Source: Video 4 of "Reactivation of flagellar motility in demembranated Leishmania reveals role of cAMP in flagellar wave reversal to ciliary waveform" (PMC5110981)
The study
The authors strip the membrane from promastigotes of the parasite Leishmania donovani (wild type, AG83) with 0.1% Triton X-100, so that small molecules can reach the axoneme, the motor structure inside the flagellum, directly. They then test how added chemicals affect the flagellum.

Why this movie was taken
It follows extracted cells in one field before and after ATP is supplied. ATP (final 1.5 mM) is added very gently from one side of the field, to avoid vibration, and left to diffuse through the sample. A white arrow is said to mark the addition at about 6 s of the video. Single panel, grey differential interference contrast, 40X, no fluorescent marker, about 24 °C. Each cell is an elongated body with one flagellum. The legend gives a 10 µm bar and playback at 1/20 of real time (10 frames per second); no clock is visible in the two frames seen, so real elapsed time is uncertain.

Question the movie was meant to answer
Do the extracted cells or their flagella behave differently before and after ATP is added, and if so, when and how?

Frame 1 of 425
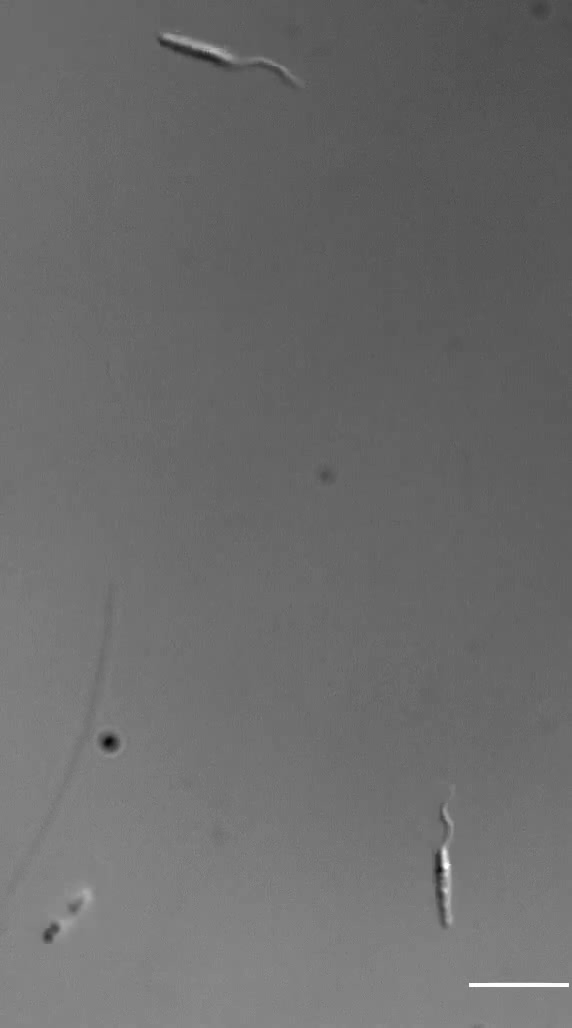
Two Leishmania donovani promastigotes lie here as demembranated models, awaiting the fuel for their motors. Each keeps a slender body about 8 µm long with a single flagellum at its anterior end. The body probably holds its shape because the corset of microtubules beneath the membrane survives Triton; a third, out-of-focus object may be another cell or a remnant.

Inside the flagellum, a 9+2 axoneme runs alongside the paraflagellar rod. In living promastigotes, axonemal dyneins hydrolyse ATP to slide neighbouring doublets, and the structure's constraints turn sliding into bending. Waves usually travel from tip to base and pull the cell flagellum-first, while base-to-tip strokes reorient it.

Detergent lets the cell's own ATP and other small molecules escape, so added ATP can reach the dyneins directly. The experiment asks whether ATP alone restarts the axoneme, and whether any beating that returns has a normal wave direction and moves the cell.

No ATP has been supplied yet. Both flagella hold gentle bends, one a shallow curve and the other a tighter wave, as expected if ATP-depleted dyneins lock the doublets in rigor. A single frame cannot show that they are still, so inactivity is an inference to be tested in the frames before the addition.

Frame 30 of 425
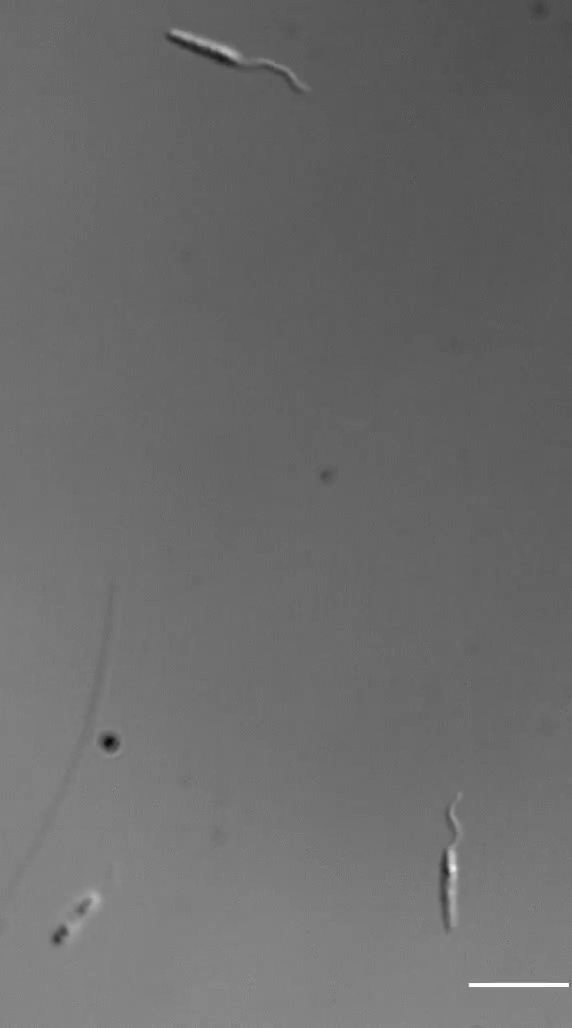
The axonemes are inactive before ATP. Each flagellum keeps its own bends through successive moments, with no wave travelling in either direction, which supports the inactivity inferred earlier. In living promastigotes, which beat many times a second, bends would be caught at changing positions along the flagellum.

Both cells shift by slightly under 1 µm, but this is not swimming. They point in different directions yet move sideways together, and the out-of-focus third object goes with them, so fluid flow or stage drift is the likely cause. The upper cell also tilts slightly as a unit, and the lower cell's flagellar tip becomes clearer, probably as it tilts into focus.

Without ATP to release them, dyneins probably stay bound to neighbouring doublets, stiffening the axoneme in its last shape. Elastic structures such as the paraflagellar rod could also hold the bends, and stillness alone cannot separate these explanations. This gives a quiet baseline for ATP.

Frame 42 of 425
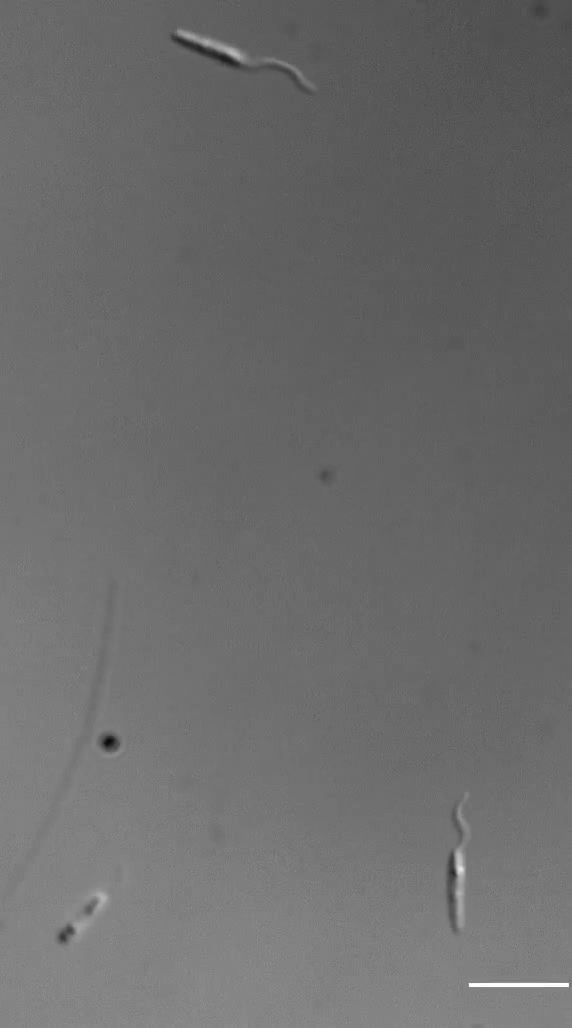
Both axonemes remain inactive, and ATP has not yet been added. The upper cell's flagellum keeps its shallow curve and the lower cell's keeps its tighter S-bend. Neither bend moves along the flagellum, and no new bend starts at base or tip, so the dyneins are producing no coordinated doublet sliding that can be seen at this resolution.

Both bodies are carried about 0.5–0.7 µm in the same direction, and the out-of-focus third object moves with them. The upper cell's shift alone could pass for slow flagellum-first swimming, because it lies roughly along that cell's axis. But the lower cell moves the same way at right angles to its own axis, which its motionless flagellum could not drive. Passive transport is the better reading, although slow flow and stage drift remain hard to separate.

The flagella hold their shapes while being carried, which fits axonemes stiffened by rigor dyneins but does not prove it. Any later response to ATP must therefore appear as a change in flagellar shape, since displacement alone already occurs without fuel.

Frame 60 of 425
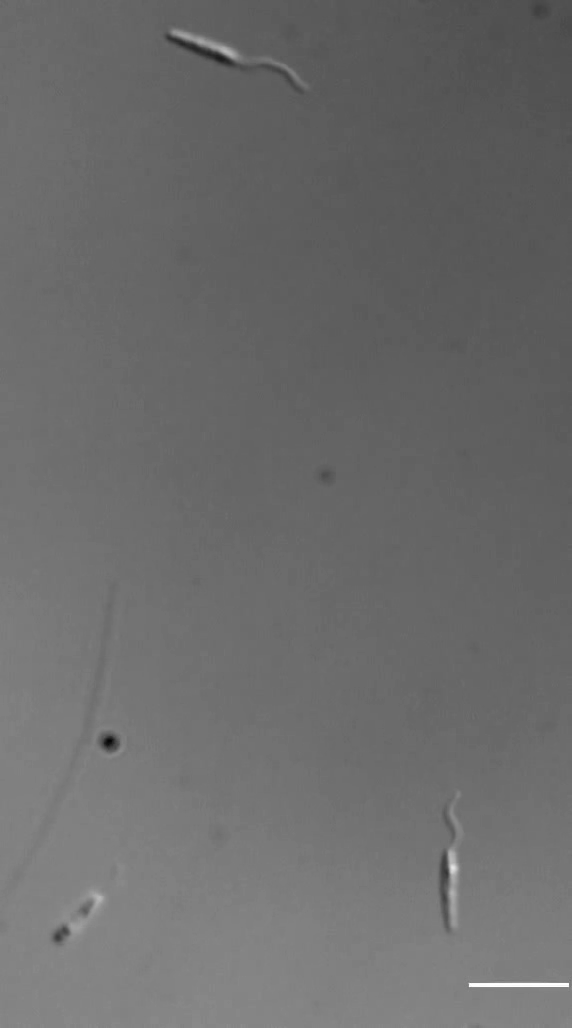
Both axonemes stay inactive. The upper flagellum keeps its shallow curve and the lower one its S-bend, with no wave travelling from either end. No ATP mark has appeared, so this stillness still belongs to the fuel-free baseline. The file holds each image for two or three frames, so the interval contains about seven new views, roughly 0.04 s if the 20-fold slowing is right. A living promastigote beating 20–25 times a second (PMC7595685) would pass through most of a beat in that time, and its bends would visibly move.

The drift has reversed. Both bodies and the third object slide back together by about 0.5–0.7 µm, so the upper cell now moves posterior end first, with its flagellum trailing. Transport that carries all three cells one way and then the other is passive, and the earlier resemblance to flagellum-first swimming does not survive.

The dark speck near the third object stays in place while the cells slide past. If it sits on the glass, the fluid is moving rather than the stage.

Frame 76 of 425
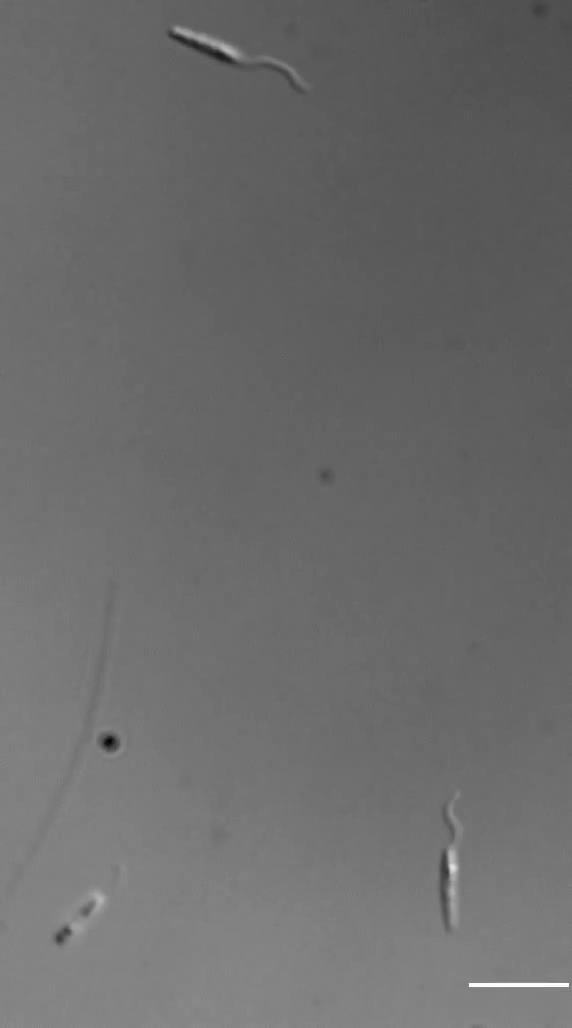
The axonemes are still inactive, and no ATP mark has appeared. The upper flagellum keeps its shallow curve and the lower its S-bend, with no travelling wave or new bend, so the fuel-free axoneme makes no coordinated doublet sliding that can be seen here.

The shared drift has nearly stopped. The lower cell and the third object hold their places within about 0.1 µm, while the upper cell shifts by about 0.3 µm with its flagellar bends intact, a small passive movement. This near-still field is a useful baseline: the flagella keep their bends whether the fluid carries the cells or leaves them at rest. The bends are therefore held by the flagella themselves, probably by dyneins in rigor or by elastic structures such as the paraflagellar rod, and are not shapes imposed by flow.

The third object has a faint thread at one end, possibly a flagellum, which makes a damaged or out-of-focus cell more likely.

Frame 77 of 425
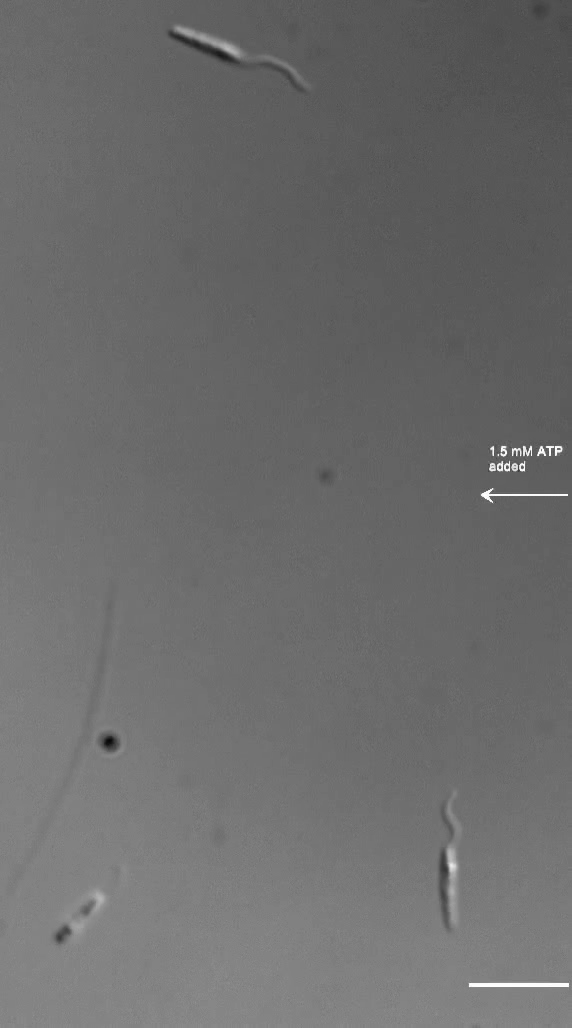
ATP is now marked as added, but both axonemes remain inactive: the upper flagellum keeps its shallow curve and the lower its S-bend, with no clear shift of either body. This is one new image, about 5 ms if playback is slowed 20-fold, too short for ATP to cross the field, so this is effectively the last baseline view. The cells sit where they did before, so no visible cut or surge of fluid coincides with the mark. At ten new images per second of video, the mark appears about 3 s in, earlier than the stated 6 s.

The arrow points in from the side nearer the lower cell, about 12 µm from that edge of the field; the upper flagellum's tip is about 27 µm away. If ATP spreads from that side, it should probably reach the lower axoneme first. A source far outside the field would shrink that difference, and the annotation shows the timing of addition, not ATP's arrival at the dyneins.

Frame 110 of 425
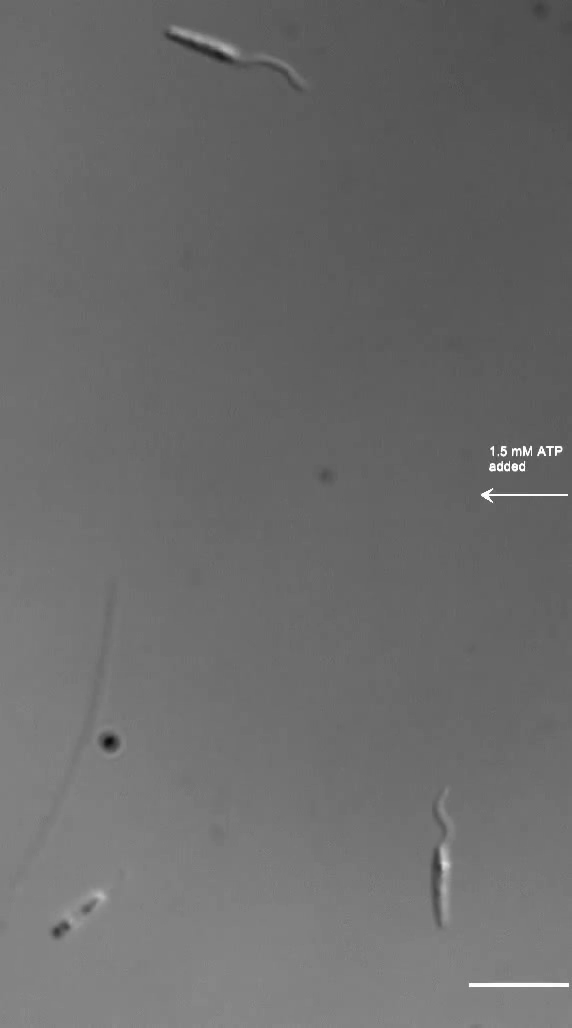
Both axonemes remain inactive after the ATP mark. The upper flagellum keeps its shallow curve and the lower its S-bend, with no bend moving or starting anywhere, so there is still no visible dynein-driven sliding. Only 13 new images have passed, about 0.07 s if playback is slowed 20-fold, long enough for ATP to diffuse roughly 5–10 µm. Probably little or none has reached the dyneins, and any that has may still be too dilute to release rigor.

The cells do start drifting again, mostly in the second half of the interval. The lower cell slides sideways by about 0.8 µm, away from the side where ATP enters, with its S-bend intact. The upper cell, moving posterior end first, and the third object shift only about 0.3–0.4 µm. Stage drift alone would move all three equally, so local flow now looks more likely. The addition may have caused it, but drift also occurred before ATP. Such flow could carry ATP in faster than diffusion alone.

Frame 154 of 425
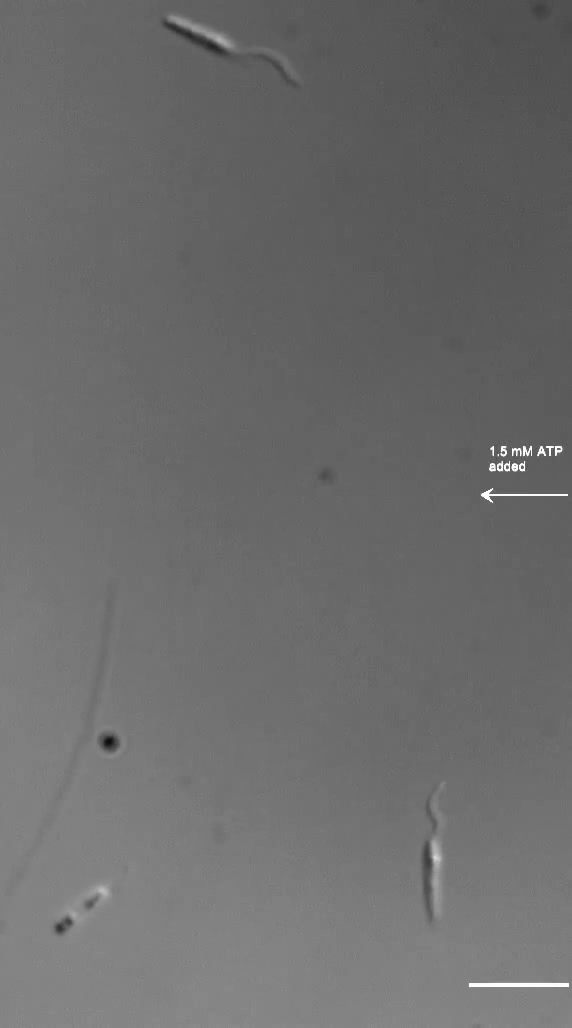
Neither axoneme has clearly restarted. Thirty-one new images after the ATP mark, about 0.15 s if playback is slowed 20-fold, the upper flagellum keeps its shallow curve and the lower its S-bend, with no bend travelling along either. The lower S-bend looks marginally shallower near its base, but a slight roll or tilt of the cell could produce that, so it is not evidence of dynein-driven sliding.

The lower cell moves about 1 µm, mostly late in the interval, partly flagellum-first but also sideways. The upper cell moves about as far and the third object about half as far, and both share the part of the motion that is flagellum-ward for the lower cell, so passive transport explains it better than swimming. The upper cell also turns a few degrees as a unit. The third object lacks the cells' sideways shift, which again favours uneven flow over pure stage drift.

Diffusion alone could by now carry ATP only about 10 µm, not quite to the lower axoneme even from the field's edge. The continued stillness is therefore expected, unless flow has brought ATP in faster.

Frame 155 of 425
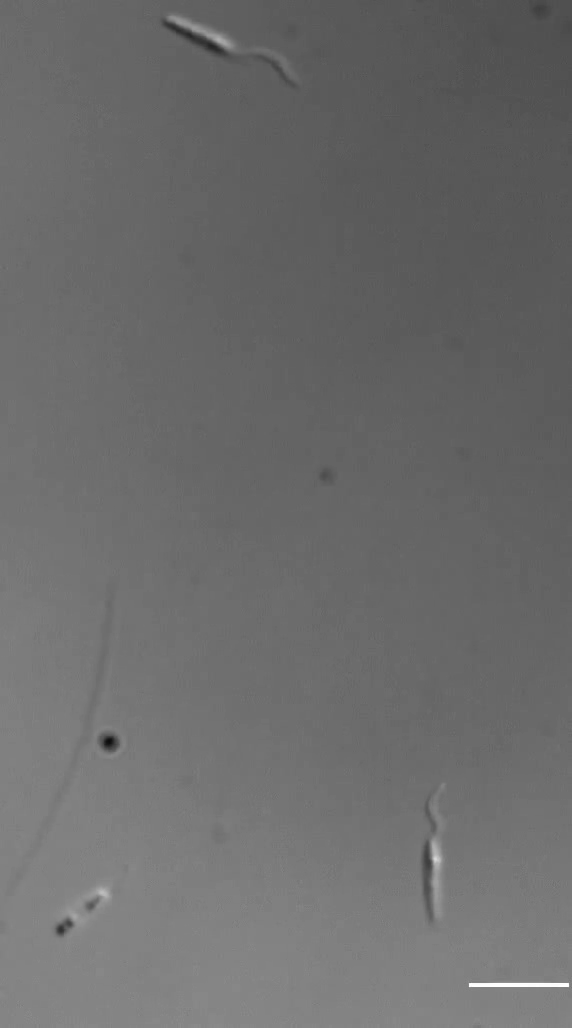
Neither axoneme responds in this step, which is a single new image, about 5 ms if playback is slowed 20-fold. The upper flagellum keeps its shallow curve, the lower one keeps its S-bend, and neither body moves measurably. A flagellum beating 20 times a second would complete only about a tenth of a cycle in that time, so this step alone says little. The stillness carries weight only because the same bends have persisted since before the addition.

The ATP mark disappears here after being shown for about 31 new images, 3 s of video or roughly 0.15 s of real time if the slowing is right. Nothing suggests that ATP has been removed: the marking has ended, while the nucleotide is probably still spreading and its concentration around the cells still rising. The dyneins therefore probably remain in rigor, with too little ATP around them to release the doublets and start coordinated sliding, although an axoneme damaged by extraction would look the same so far.

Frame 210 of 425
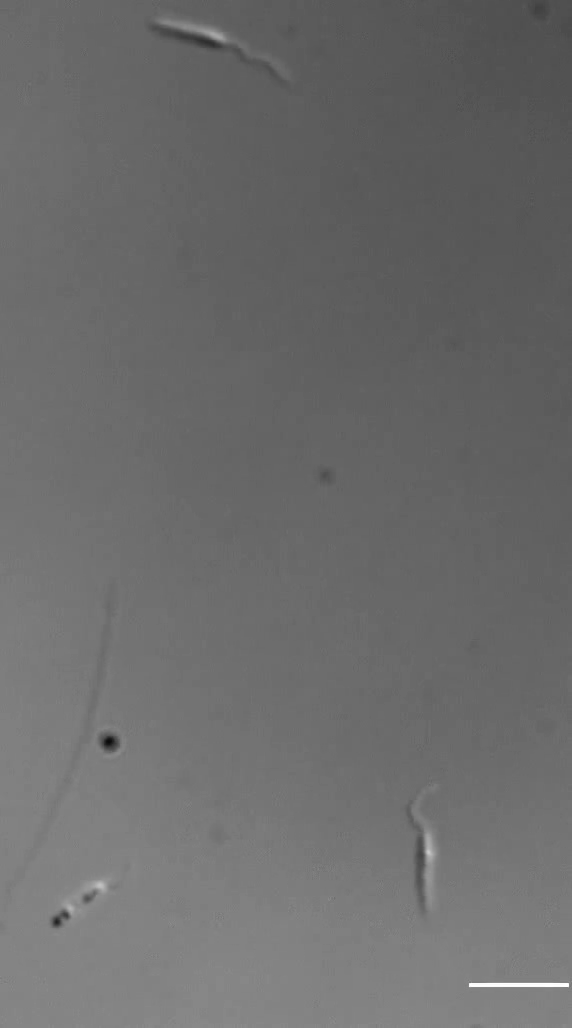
ATP has restarted both axonemes, which rules out the earlier possibility that extraction had disabled them. The lower flagellum's tip swings aside by frames 162–165 and hooks by 170. That bend then reaches the flagellar base by frame 201 while an opposite bend follows it from the tip, so the wave runs tip to base, as in forward-swimming promastigotes. The upper flagellum turns up a new bend at its tip by frames 170–172, and it also moves toward the body.

ATP is probably releasing dyneins from rigor, so doublets slide in coordinated turns. Tip initiation must be built into the axoneme or its stable attachments, since the membrane and soluble factors were stripped.

The lower cell leads, as a front from its side would predict, but by only about three new images, a surprisingly short lag for an axoneme nearly twice as far from the field's edge. The response begins about 35 images after the mark, and this first bend needs about 13 images to reach the base, a slow start.

The lower body rocks slightly as its flagellum swings, so the beat exerts force. Net swimming is not yet evident: the inactive third object shares part of the drift, and the upper cell moves posterior end first.

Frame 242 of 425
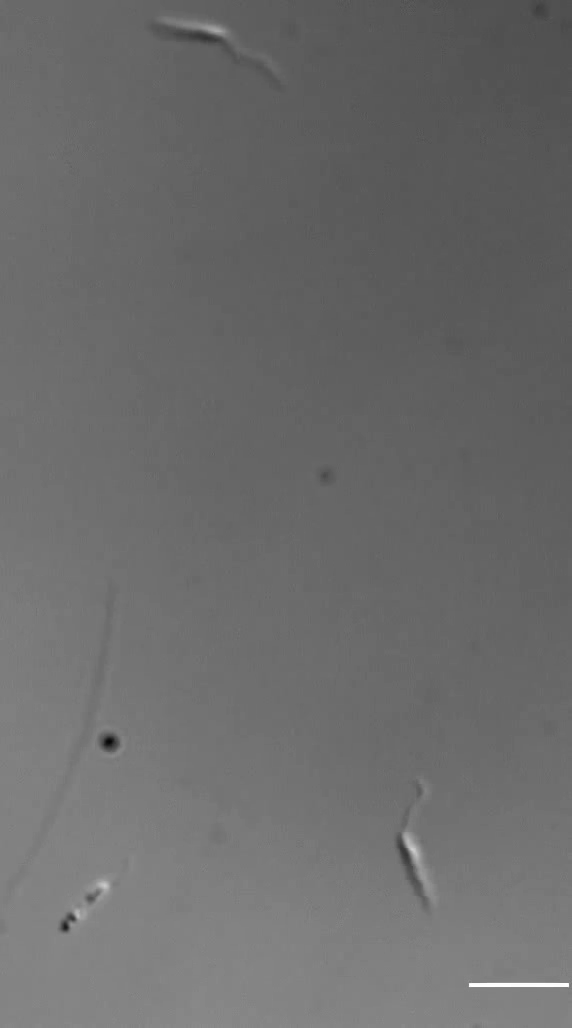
Both axonemes now sustain tip-to-base beating, and the lower one is speeding up. In the lower flagellum, a hook forms at the tip by frame 220, reaches the basal half by frame 231 while the tip swings the other way, and is replaced by a fresh tip hook by frame 242. This cycle fills about nine new images, roughly half the 19 or so that separated the first tip hook from the one at 220. The likely cause is rising ATP: dyneins wait less time for nucleotide, so doublets slide faster. Gradual release of rigor links could contribute.

The upper axoneme bends more strongly than before, and its largest bend moves toward the body by frame 237. Its smaller, apparently slower beat fits later or lower ATP exposure, though differing extraction damage is possible.

The lower body rocks through some 20–25°, so the beat delivers real force. Yet at matching phases the cell has shifted about 1 µm, mostly sideways, without clear flagellum-first advance, so propulsion remains unproven.

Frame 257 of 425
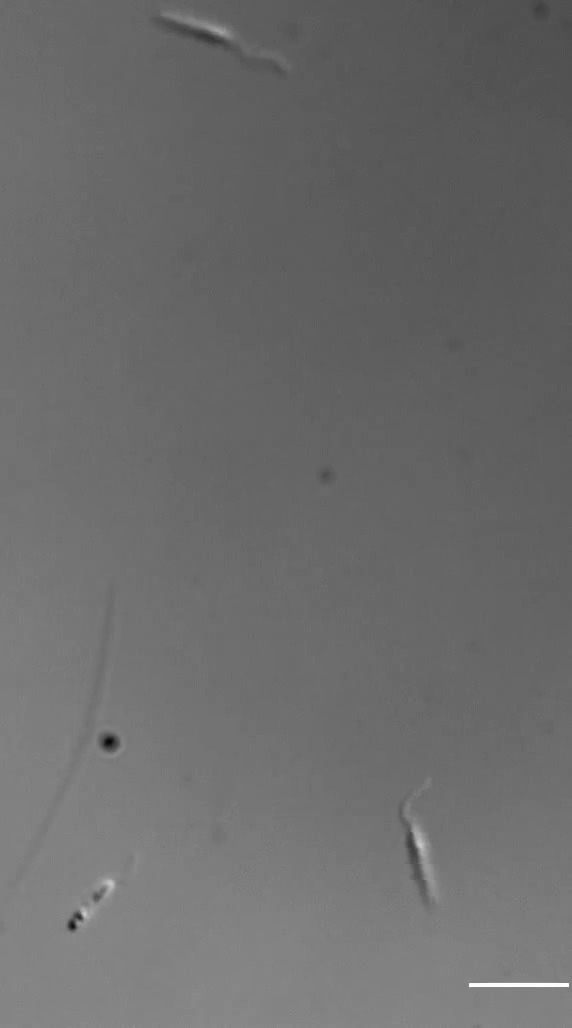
ATP-driven beating continues in both axonemes, so this is sustained cycling, not a brief recoil as rigor is released. In the lower flagellum, the tip hook of frame 242 grows into a broad distal arc by frame 247. By frame 252 an opposite bend occupies the middle, and it reaches the base by frame 257, so waves still run tip to base. Most of a cycle fits in six new images, against about nine for the whole previous cycle. The dyneins are therefore probably still speeding up as ATP rises, although one incomplete cycle cannot show that firmly.

The lower body swings nearly upright and then partly back as it balances the flagellar force. Its centre moves by roughly half a micrometre flagellum-ward, while the inactive third object shares only its sideways shift. This hints at propulsion, though the beat phases do not match exactly.

The upper flagellum's tip swings across and then curls back, while its body tilts only a few degrees, consistent with its smaller beat.

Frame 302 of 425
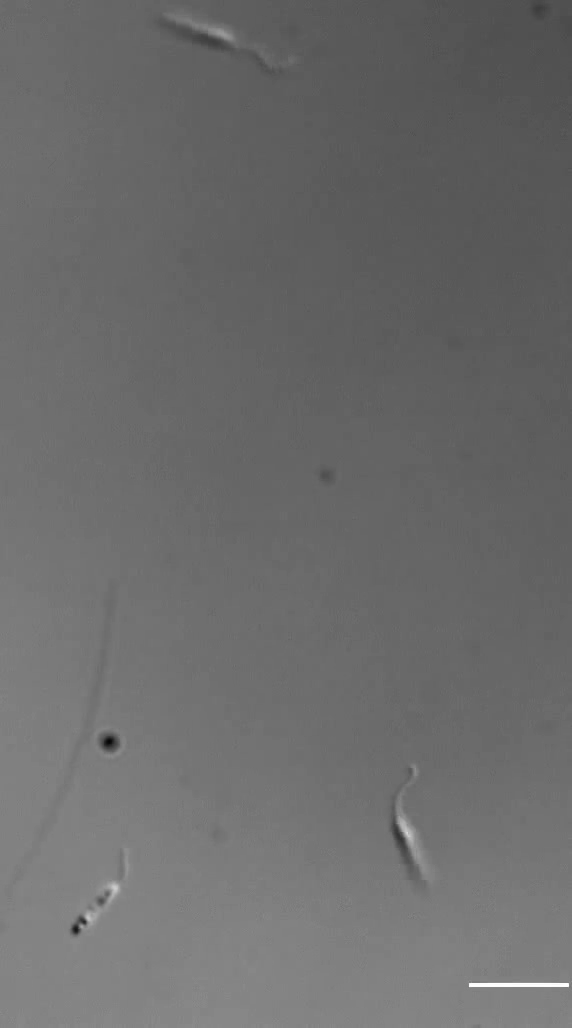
Both axonemes keep beating strongly, and the lower cell now appears to turn its beat into forward swimming. Its flagellum hooks sharply sideways at frames 265–267, 282 and 295–297, with the body rocking upright each time. That is two whole beats of about six new images each, faster than the nine-image cycle before, as expected if ATP is still rising. From the first to the last of these hooks the cell advances about 1 µm flagellum-first, while the third object drifts about 0.4 µm the other way, so shared flow is a poor explanation.

The upper flagellum makes deeper bends, and by frame 302 its middle forms a trough with the tip curled back. At frame 287 its proximal part fades from focus, suggesting out-of-plane bending or cell roll. Its body's small shift is mostly shared drift.

The third object is now clearly a flagellated cell or remnant. Its flagellum swings about 1 µm relative to its body, slowly and without a visible wave: either weak reactivation or passive tilt. My calling it inactive is therefore less secure.

